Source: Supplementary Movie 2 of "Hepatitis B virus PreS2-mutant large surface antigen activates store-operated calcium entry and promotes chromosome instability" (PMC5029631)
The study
The authors ask how the hepatitis B virus large surface antigen (LHBS), wild type or a preS2 deletion mutant found in patients' livers, affects calcium handling and cell division in cultured human hepatocytes. They use NeHepLxHT, an immortalized hepatic progenitor line, stably expressing a control SNAP tag, SNAP-tagged wild-type LHBS or SNAP-tagged preS2-LHBS.

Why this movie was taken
It is part of the live imaging of mitosis in these lines. It is a single panel of differential interference contrast (DIC, transmitted light) images, with no fluorescent marker, taken with a 20x/NA 0.4 objective at 37°C and 5% CO2. Frames are 10 min apart; the printed clock runs from 0 to 150 min over 16 frames. White arrows mark the mother cell or its daughter cells. Other cells are also in view. Which of the lines is shown is not stated in the file. No scale bar is visible.

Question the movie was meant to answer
How does the arrowed cell go through mitosis, and what is the outcome?

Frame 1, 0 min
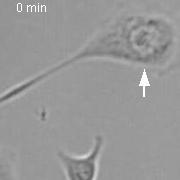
The arrowed cell is an immortalized human hepatic progenitor that is still spread on its substrate, probably in late G2 or at the start of prophase. Its body is broad and thin at the nuclear end and tapers into a long process that runs out of view, a shape that needs adhesions and an intact interphase microtubule and actin array. The nucleus remains a distinct round compartment, with a dense mass inside that could be a nucleolus or early condensing chromatin; unlabelled DIC cannot separate the two. Granular cytoplasm, probably mitochondria and vesicles, surrounds it.

In adherent cells generally, Cdk1–cyclin B activation loosens adhesions and stiffens the cortex so that the cell rounds, while the nuclear envelope breaks down and a spindle aligns the chromosomes. Once every kinetochore is attached, the checkpoint releases anaphase, and an actomyosin ring divides the cytoplasm. Calcium signals are thought to contribute to several of these steps, including cytokinesis. LHBS is made and can accumulate in the ER, the main calcium store, so the study asks whether wild-type or preS2-deleted LHBS disturbs division. The line here is unstated, so this cell alone cannot assign an effect to LHBS. A neighbour below is also spread, with two pointed extensions, and shows no sign of mitosis.

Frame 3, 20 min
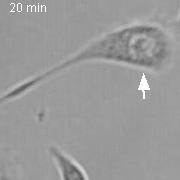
The arrowed cell is beginning to pull in its margins while its nucleus stays intact, which probably marks early prophase rounding. Between 10 and 20 min the thin upper margin of the body withdraws toward the nucleus. The body becomes narrower, with denser cytoplasm and a sharper outline, as expected when the same volume is gathered into a thicker shape. In adherent cells entering mitosis, Cdk1 activity dismantles focal adhesions and RhoA-driven myosin tightens the cortex; that probably acts here, although a migrating cell retracting a lamella would look similar.

The nuclear boundary persists at 20 min, so envelope breakdown is not yet evident. The dense material inside changes its pattern from frame to frame, too little to show condensation. The long process remains extended, so its attachment and cytoskeletal support outlast those of the body margin.

The neighbour withdraws one of its two extensions by 10 min and becomes spindle-shaped, more like interphase motility than rounding.

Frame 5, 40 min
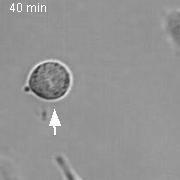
The arrowed cell has rounded up and entered mitosis, probably reaching prometaphase. By 30 min its spread body is a smooth sphere and the nuclear boundary is gone, which suggests envelope breakdown between 20 and 30 min. The missing boundary and the lack of blebbing make simple migration or dying-cell retraction less likely than mitosis.

Adhesions let go in sequence. The broad nuclear end released first, and the body moved more than two rounded-cell diameters toward the process, which probably still anchored it. The process is thick and beaded at 30 min, as expected when a thin tube loses cytoskeletal support under membrane tension, and by 40 min only a small knob remains. The even outline probably reflects RhoA–myosin cortical tension balanced by internal pressure, which makes room for a spindle.

Dark granules lie mostly near the cortex at 40 min, around a smoother centre with a faint oblique streak. The streak could be chromosomes gathering, but a metaphase plate is not yet clear.

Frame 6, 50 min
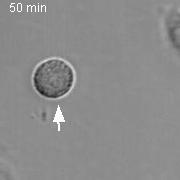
The arrowed cell remains in mitosis, having finished rounding, and is probably still in prometaphase or metaphase. The last knob of its process is gone by 50 min and the outline there is smooth, so the remnant was probably drawn back into the body, although it could have been shed between frames. The body itself is hardly rounder than at 40 min (long-to-short axis ratio 1.05 against 1.08, and 1.14 at 30 min), so cortical tension had already evened out most of the surface before this tether was lost. The cell also shifts away from the knob's former side by about an eighth of its diameter, which fits release from that last attachment.

The faint central streak is not retained, which weakens the suggestion that it was a forming plate; a plate that turned or tilted with the spindle could also vanish from view. Granules still crowd the cortex, leaving a finer-textured centre where a spindle could exclude organelles. The cell neither elongates nor furrows, so anaphase is not evident about 20 min after rounding was first seen, an unremarkable interval for human cells.

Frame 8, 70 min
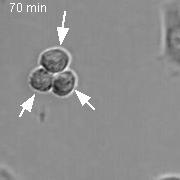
The arrowed cell divides into three instead of two, which points to a multipolar, probably tripolar, spindle. It is still a single sphere at 60 min, with only a faint dark mark near its centre. By 70 min three rounded lobes meet at a common centre, so anaphase onset and furrowing probably both fell within those 10 minutes.

With three poles, the chromosomes usually line up in a Y-shaped plate, and each pair of separating masses can direct RhoA and myosin to the cortex between them. That would explain three clefts converging together, rather than one daughter dividing again. Extra centrosomes or a split spindle pole could be the cause; DIC shows neither.

The upper lobe has an outline about 15–30% larger than the others, which hints at unequal cytoplasm, although lobes lying at different heights would also look unequal. In multipolar divisions of other human lines, chromosomes are nearly always shared unequally [PMC2289843]; this movie cannot show them. The smooth lobes argue against apoptotic blebbing. Division comes about 40 min after rounding, so no long checkpoint arrest occurred. Thin bridges may still link the lobes, so abscission remains unproven.

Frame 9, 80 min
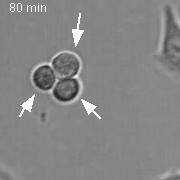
The three daughters hold their separation, so the tripolar split is a stable partition so far, with no furrow regressing. At 80 min each is rounder, with a smooth outline and deep clefts against its sisters, as expected when cortical tension stays high just after ingression. The left daughter now has the smallest outline, roughly 15–30% below its sisters, while the upper and lower ones have become closer in size. Outlines that change this fast in round cells probably reflect height and shape as well as volume, so the share of cytoplasm is uncertain.

The trio turns about 20–25° clockwise and shifts slightly while keeping its triangular arrangement. The daughters are therefore probably still coupled by midbody bridges or membrane adhesion and only weakly held to the substrate, though DIC cannot show which. Their rearrangement could come from cortical relaxation, or from medium movement acting on a loosely attached group.

The lower daughter has a smoother centre inside a dark rim, but no distinct nucleus is visible in any of the three; nuclear reassembly is unproven, and the rim could partly reflect focus. None has begun to respread, whereas a neighbour at the edge is flat and pointed, as in interphase.

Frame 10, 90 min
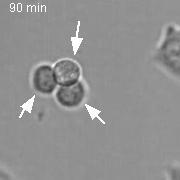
The upper daughter settles between its sisters and stacks with them rather than fusing, while those two begin to part. Its centre moves about a third closer to the line joining them and its rim now overlaps both, with its whole outline still visible. Over the same 10 minutes the left and lower daughters move about 15% farther apart, so the trio is rearranging rather than contracting. The upper cell has probably been carried partly over or under the others by midbody bridges or cell–cell adhesion, with little grip on the substrate to resist. A regressing furrow would instead erase the boundary between two cells, and none is lost here.

The left daughter lengthens to an oval and the lower one broadens slightly. Their cortical tension may be easing as mitotic exit proceeds, but their blurred edges suggest they also sit at a different height, so respreading is not yet shown. The sharper granules in the upper daughter could likewise be vesicles brought into focus.

The three outlines now differ by only about 12% in area. If each cell is roughly ellipsoidal, their volumes add up to about that of the mother at 60 min, so the whole mother has been shared among three fairly similar cells. The interphase neighbour shortens its pointed extension, consistent with ordinary motility.

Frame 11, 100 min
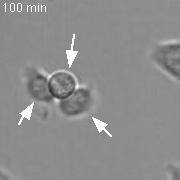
Two of the three daughters now appear to be respreading, which suggests that mitotic exit is under way. The left daughter loses its oval outline, pushes a faint, thin protrusion outward and gains an angular corner near its sister. The lower daughter lengthens and its margin softens. As Cdk1 activity falls, cells generally relax cortical tension, rebuild adhesions and resume Rac- and Arp2/3-driven protrusion, which probably acts here. Defocus could soften an edge, but would not readily give one cell a directed extension.

These two daughters move apart while the upper one settles between them, still touching both, so the triangle opens into a wide V. New traction on the substrate could pull them apart, with adhesion or bridges holding the middle cell.

The upper daughter stays a sharp sphere, perhaps because it sits higher and lacks substrate contact, or because it is exiting more slowly. All three remain separate, with no furrow regression, though nuclei and abscission are still unresolved.

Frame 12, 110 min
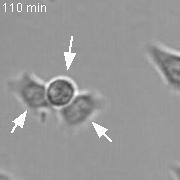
The two outer daughters keep respreading, which strengthens the case that they have left mitosis and are rebuilding adhesions. The left daughter widens its thin protrusion into a fan with pointed corners, and the lower daughter, still oval at 100 min, now has an angular body with a faint skirt at its outer corner. Both extend mainly away from the upper sister, as expected if Rac-driven actin assembly is favoured at free edges and suppressed at cell contacts. They also move farther apart, probably by traction. In fibroblasts such pulling was proposed to thin and break midbody bridges, whereas in HeLa cells tension on the bridge delays abscission [PMC9730121], so separation here need not mean that a bridge is about to be cut; no bridge is resolved.

The upper daughter remains a smooth sphere between them about 40 min after the furrows appeared. It could be held off the substrate by its sisters or be slower to exit mitosis, perhaps through unequal chromosome inheritance. It does not bleb, so death is not evident. A faint rounded area in the left daughter could be a re-forming nucleus, but its boundary is uncertain. All three cells remain distinct.

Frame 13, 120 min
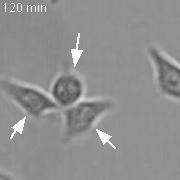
The two outer daughters polarize, so respreading has become organized traction rather than simple flattening. The left daughter turns its fan into a long tapered extension facing away from its sisters and becomes spindle-shaped. The lower daughter draws out two pointed corners with a concave edge between them, as expected when contractile actin bundles pull between new adhesions. Both now resemble the interphase neighbour. An oval, paler area in the left daughter strengthens the case for a re-formed nucleus, though focus also seems to have shifted toward the substrate.

The upper daughter stays round but no longer sits over its sisters as they pull outward. Inside the sphere lie two pale patches separated by a dark band, possibly re-forming nuclear areas, although vacuoles would look similar. If they are nuclear, this cell has already left mitosis while still round, and its delay lies in spreading. A faint projection at its free top may be its first protrusion, which would also favour delayed spreading over failure to spread; one frame cannot settle that.

The left daughter's inner end narrows toward the point where all three meet, probably held there by a midbody bridge or adhesion. The three cells stay separate, but abscission is still unproven.

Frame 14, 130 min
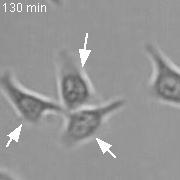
The upper daughter now respreads, so all three products of the tripolar division have left the rounded state. The faint projection seen at its free top at 120 min was a real first protrusion: by 130 min it is a broad, thin sheet tapering away from the sisters, and the sphere has become an elongated body. Spreading lags the sisters by about 20–30 min but then proceeds within one frame interval. That favours a cell held off the substrate until its sisters moved aside, and weakens slow mitotic exit from unequal chromosomes, without excluding it.

The lower daughter draws one corner into a slender process, while the left one thins its inner end into a strand as its body pulls outward. The strand still ends where all three meet, so a midbody bridge or adhesion probably resists this traction, and abscission remains unproven. Pale oval areas in the outer daughters are probably re-formed nuclei, and the lower one already holds a dark spot with a fainter second, possibly nucleoli re-forming. The upper daughter keeps pale patches divided by dark bands, now about three, so they are not a one-frame effect; separate nuclei, one lobed nucleus or vacuoles could each produce them.

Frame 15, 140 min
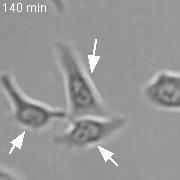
The three daughters are settling into an interphase-like state, each now polarized on its own attachments. The upper daughter, which at 130 min had only a short sheet beyond its body, stretches into a long wedge: its tip narrows into a process while its base broadens against the lower sister. Its late start therefore did not stop it gaining traction quickly, which further favours delayed substrate contact.

The lower daughter converts its slender process into a wider, thin sheet and extends a faint one on the opposite side, probably by Rac-driven protrusion. The dark spots in its pale oval become sharper and better separated, consistent with nucleoli re-forming 70–80 min after division. The upper daughter shows two adjoining pale areas, which could be a lobed nucleus, separate nuclei or a vacuole.

The left daughter gathers around its oval, probable nucleus, while its inner strand becomes thinner yet still reaches toward the junction, so abscission remains unresolved. The edge neighbour retracts its long process with its nucleus apparently intact, which fits motility, though early rounding is possible.

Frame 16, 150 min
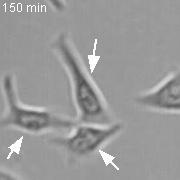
The three daughters end the movie as separate, spread, polarized cells, about 80 min after the tripolar split, with no furrow regression or death seen. The left daughter flattens into an angular body, adds a faint protrusion at its outer side and replaces its taut inner strand with a broader, thinner sheet reaching the junction. Renewed spreading along that side suggests the strand was largely a cell process rather than only a midbody bridge, though abscission remains unresolved.

The upper daughter narrows and lengthens, probably as traction at its tip works against its broad base. Its two pale areas are still divided by a dark band, deeper than any shading within the left daughter's single pale oval. The cell is now hardly wider than these areas, so the outline around them may be the cell edge, and one lobed nucleus, two nuclei or a vacuole beside a nucleus all remain possible. The lower daughter narrows its outer sheet into a process, consistent with motility. The edge neighbour re-extends a point, which argues against early rounding.

Tripolar division probably distributed chromosomes unequally, as in other human lines [PMC2289843], but DIC cannot show ploidy, long-term survival or, with the line unstated, any LHBS effect.

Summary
An adherent human hepatic progenitor dismantles its interphase attachments, rounds up for mitosis and splits into three cells that respread. At 0–20 min its nucleus is intact while its margins begin to retract. By 30 min it is a near-sphere without a visible nuclear boundary, probably through Cdk1-driven adhesion loss, RhoA–myosin cortical tension and envelope breakdown. Its long process is gone by 50 min and it is still one sphere at 60 min. By 70 min three clefts have cut it into three lobes, most simply explained by a tripolar spindle directing furrows between three separating chromosome masses.

The daughters stay rounded and touching through 90 min, when their estimated volumes are similar and together about equal the mother's. Two respread from 100 min, probably as falling Cdk1 activity restores adhesion and protrusion, and are polarized by 120 min. The third, still round at 120 min with a faint first projection, spreads by 130 min. At 150 min all three are flat, with probable nuclei, and no furrow has regressed.

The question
The movie answers the outcome clearly and the route only partly. The arrowed cell rounds between 20 and 30 min, remains in mitosis through 60 min and divides into three between 60 and 70 min. The frames at 60 and 70 min bracket the split; 80–150 min show that it holds, since three separate cells respread. A companion movie from the same paper shows an arrowed cell that rounds similarly but divides into two.

The tripolar spindle is inferred, because DIC shows no poles, chromosomes or convincing plate, and anaphase falls between frames. Abscission is also unproven, as the daughters still meet at 150 min. With the line unstated and one cell followed, the movie cannot say whether LHBS or altered calcium caused this.

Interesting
1. The three-way division is not much slower than a two-way one: 40 min pass from the first rounded frame to the first cleaved frame, against 30 min in the companion cell, with 10-min sampling. In HEK293 cells, metaphase lasted 91 min on average in multipolar mitoses against 34 min in bipolar ones, but ranged from 16 to 220 min [PMC2289843]. A short delay is therefore within the known range and need not mean a weakened checkpoint. The timing is fairly certain; the checkpoint state is unknown. Imaging H2B and centrin, with and without an Mps1 inhibitor, every minute would test it.

2. One daughter respreads 20–30 min after its sisters, having lain over or under them at 90 min. Both daughters of the companion two-way division flatten within about 30 min of cleavage, as the outer two do here. Pale patches inside the late daughter while it is still round at 120 min, if nuclear, would favour lost substrate contact over slow mitotic exit; their dark dividing band, kept to 150 min, leaves one lobed nucleus, two nuclei or a vacuole possible. The delay is certain, the cause moderately so. Confocal z-stacks with a Cdk1 activity reporter and a nuclear marker would separate them.

3. The rounding mother moves nearly three rounded-cell diameters toward its process within 10 min, so lasting adhesions at that end may place the dividing cell. The displacement is certain; the mechanism is probable. Paxillin and integrin imaging, or laser-cutting the process, would test it.

